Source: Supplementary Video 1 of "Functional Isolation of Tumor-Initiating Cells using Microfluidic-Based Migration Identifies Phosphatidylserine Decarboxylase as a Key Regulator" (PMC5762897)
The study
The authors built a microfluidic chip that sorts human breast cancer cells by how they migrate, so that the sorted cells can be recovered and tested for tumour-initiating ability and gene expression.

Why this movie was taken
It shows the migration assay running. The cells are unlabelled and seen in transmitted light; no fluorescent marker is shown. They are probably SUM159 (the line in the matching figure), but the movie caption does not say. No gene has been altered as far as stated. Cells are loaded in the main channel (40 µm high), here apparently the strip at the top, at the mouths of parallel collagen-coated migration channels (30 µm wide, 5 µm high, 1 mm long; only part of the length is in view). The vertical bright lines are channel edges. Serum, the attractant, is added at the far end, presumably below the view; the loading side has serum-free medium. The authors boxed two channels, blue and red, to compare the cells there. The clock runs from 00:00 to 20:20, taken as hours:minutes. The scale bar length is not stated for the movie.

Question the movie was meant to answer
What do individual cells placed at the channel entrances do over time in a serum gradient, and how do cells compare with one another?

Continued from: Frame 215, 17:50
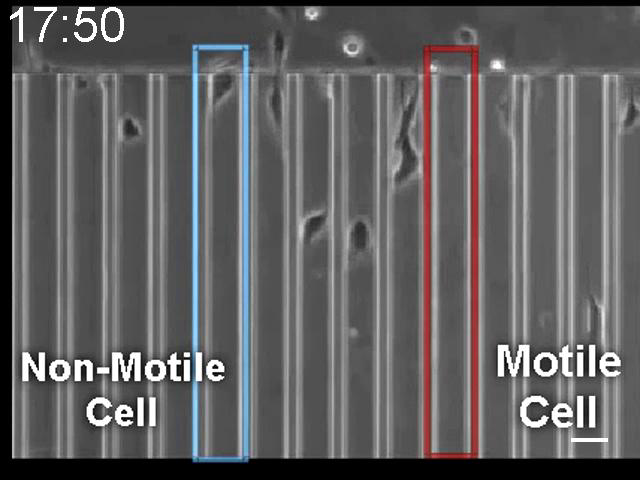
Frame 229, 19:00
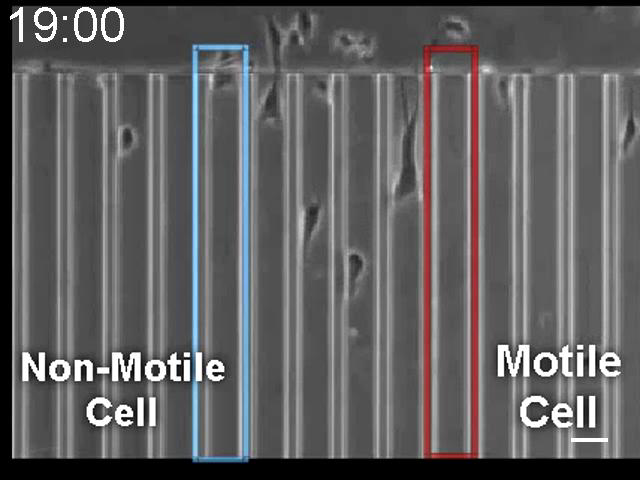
Inside the channels, a steady polarity now separates the cells that gain ground from those that reshape or turn back. Nearest the red box, the lobed chain smooths into one wedge with a broad front, about 12 µm deeper (30 µm width assumed), while its rear thins to threads at the mouth. This favours one cell, with its rear drawn in by myosin II but still anchored.

Just beyond the red box, a cell reverses: its flattened body slides back along the wall and gathers into a dark body just inside the mouth by 19:00. The former leader rounds by 18:50, then lies about 25 µm deeper with a pale process ahead. Its neighbour sends a thin process serumward while its body slips back slightly, and a new small dark body appears in that channel's mouth. The far-edge cell gains 15-20 µm, and the slow entrant passes behind the label.

The cell in the blue mouth shrinks back toward the entrance, supporting weak front traction, while the one beside it brings its dark body inside behind a blunt front.

In the loading channel, a round cell becomes two bright bodies by 18:10, which spread by 19:00, strongly suggesting division: proliferation continues alongside migration.

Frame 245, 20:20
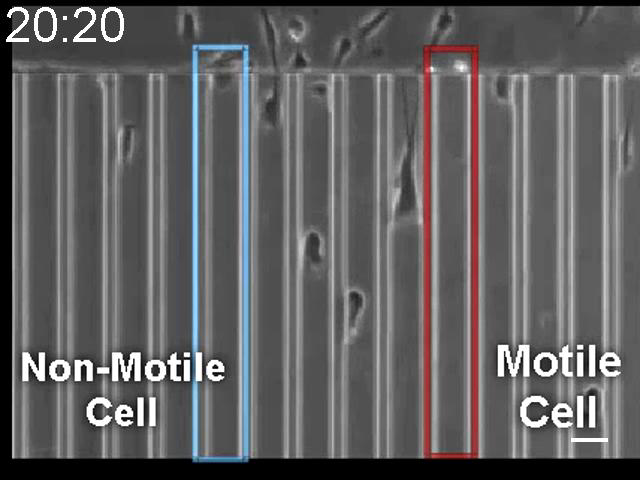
The recording ends with cells holding very different positions in the same nominal gradient. The red-boxed cell left the view hours ago, while no cell has travelled down the blue channel: the cell that started at its mouth was no longer visible by 02:05, and the later arrival probed, entered, briefly polarised and now hugs the mouth. "Non-motile" thus describes a channel in which travel was never sustained, probably by more than one cell.

The former leader gains about 35 µm in 80 minutes (30 µm width assumed), and its neighbour about 20-25 µm, first as an oblique spindle and then as a compact body after 20:05. That fits myosin II contraction following a front that holds its grip. Nearest the red box, the wedge-shaped cell advances about 15 µm while its thin rear threads lengthen, so adhesion at the mouth still resists release. Just beyond the red box, the cell that came back rounds up at its mouth. The slow entrant partly reappears deeper beside the label. The cell beside the blue box narrows without net gain, its tail still outside.

One loading-channel cell is bright and rounded around 19:20-19:45, and spread cells lie there by 19:55, so division is possible. Unlabelled images cannot show which signalling, adhesion or nuclear differences separate these cells.

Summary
Migrating along these channels requires a cell to attach, polarise, fit under a ceiling lower than its rounded body, and keep front protrusion coupled to rear release. From other work, Rac-driven actin, integrins and myosin II probably do this; none is visible here. Compact cells lined the entrances at 00:00 and had largely spread by 01:15, when the first clearly entered. The red-boxed cell entered between 02:30 and 03:00, travelled roughly 300 µm by 08:30 at nearly 1 µm/min (30 µm channel width assumed), and was out of view by 09:20. The early leader began slipping back at about 05:05, reached its mouth by 08:30, then recovered to lie over 200 µm deep at 20:20. Other cells probed, withdrew or entered late, and one beyond the red box picked up pace after about 12:00. A cell just beyond the red box lay about 50 µm deep at 16:25, then returned to its mouth by 19:00. At the blue mouth, the starting cell was no longer visible by 02:05; a cell arriving from the side at 07:35 probed from 08:55, got most of its body inside by 15:15, briefly polarised by 16:25, then shrank back. In the loading channel, some cells rounded, and a few probably divided.

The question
Partly answered. Cells at the entrances clearly behave differently under the same nominal gradient: by 08:30 the red-boxed cell is near the far edge of the view while the blue channel is empty, and at 20:20 nothing has travelled down the blue channel. Between these extremes lie stalling, reversal and late entry (05:05, 14:00, 19:00), so behaviour looks graded rather than two-class. "Non-motile" probably does not follow one cell throughout, so the two boxes are not a clean pair of individuals. The movie does not show that serum directs movement: the gradient is invisible and there is no uniform-serum or serum-free control, and entering confinement alone gives macrophages directional persistence (PMC12264731). Stepwise picture updates limit timing, and it cannot show whether differences are lasting cell traits.

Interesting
Motility rank changes with time. The leader's neighbour failed early, then entered by 06:25, so a single cut-off might sort transient states. I am confident of the changes, not their cause. Re-running recovered fast and slow cells would test whether rank persists.

Two cells turned back toward the loading side. The early leader reversed while its thin serum-side tip held (05:05 to 08:30), then returned serumward; the cell just beyond the red box went back to its mouth (17:50 to 19:00). Their polarity may be weak, since weakly polarised neutrophil-like cells in channels are the ones that can be reoriented (PMC8595366), or their adhesions may resist release. The reversals are near certain; the mechanism is a guess. Imaging Rac or RhoA activity and paxillin, with mild myosin II inhibition and a dye reporting the gradient, would help.

Entry and sustained travel seem separable: the later cell in the blue mouth passed most of its body inside but did not travel, and the slow entrant gained pace later. Front traction might limit travel more than the ceiling; in another breast cancer line the nucleus became limiting only below about 7 × 5 µm (PMC4567073), far narrower than these channels. Cell-cycle stage is a weaker candidate, because it affected speed in guided breast cancer cells without a growth-factor gradient but the gradient sped up cells in all phases (PMC5997297). I am moderately sure of the separation. Nuclear and cell-cycle reporters, with varied ceiling height and collagen density, could distinguish these.

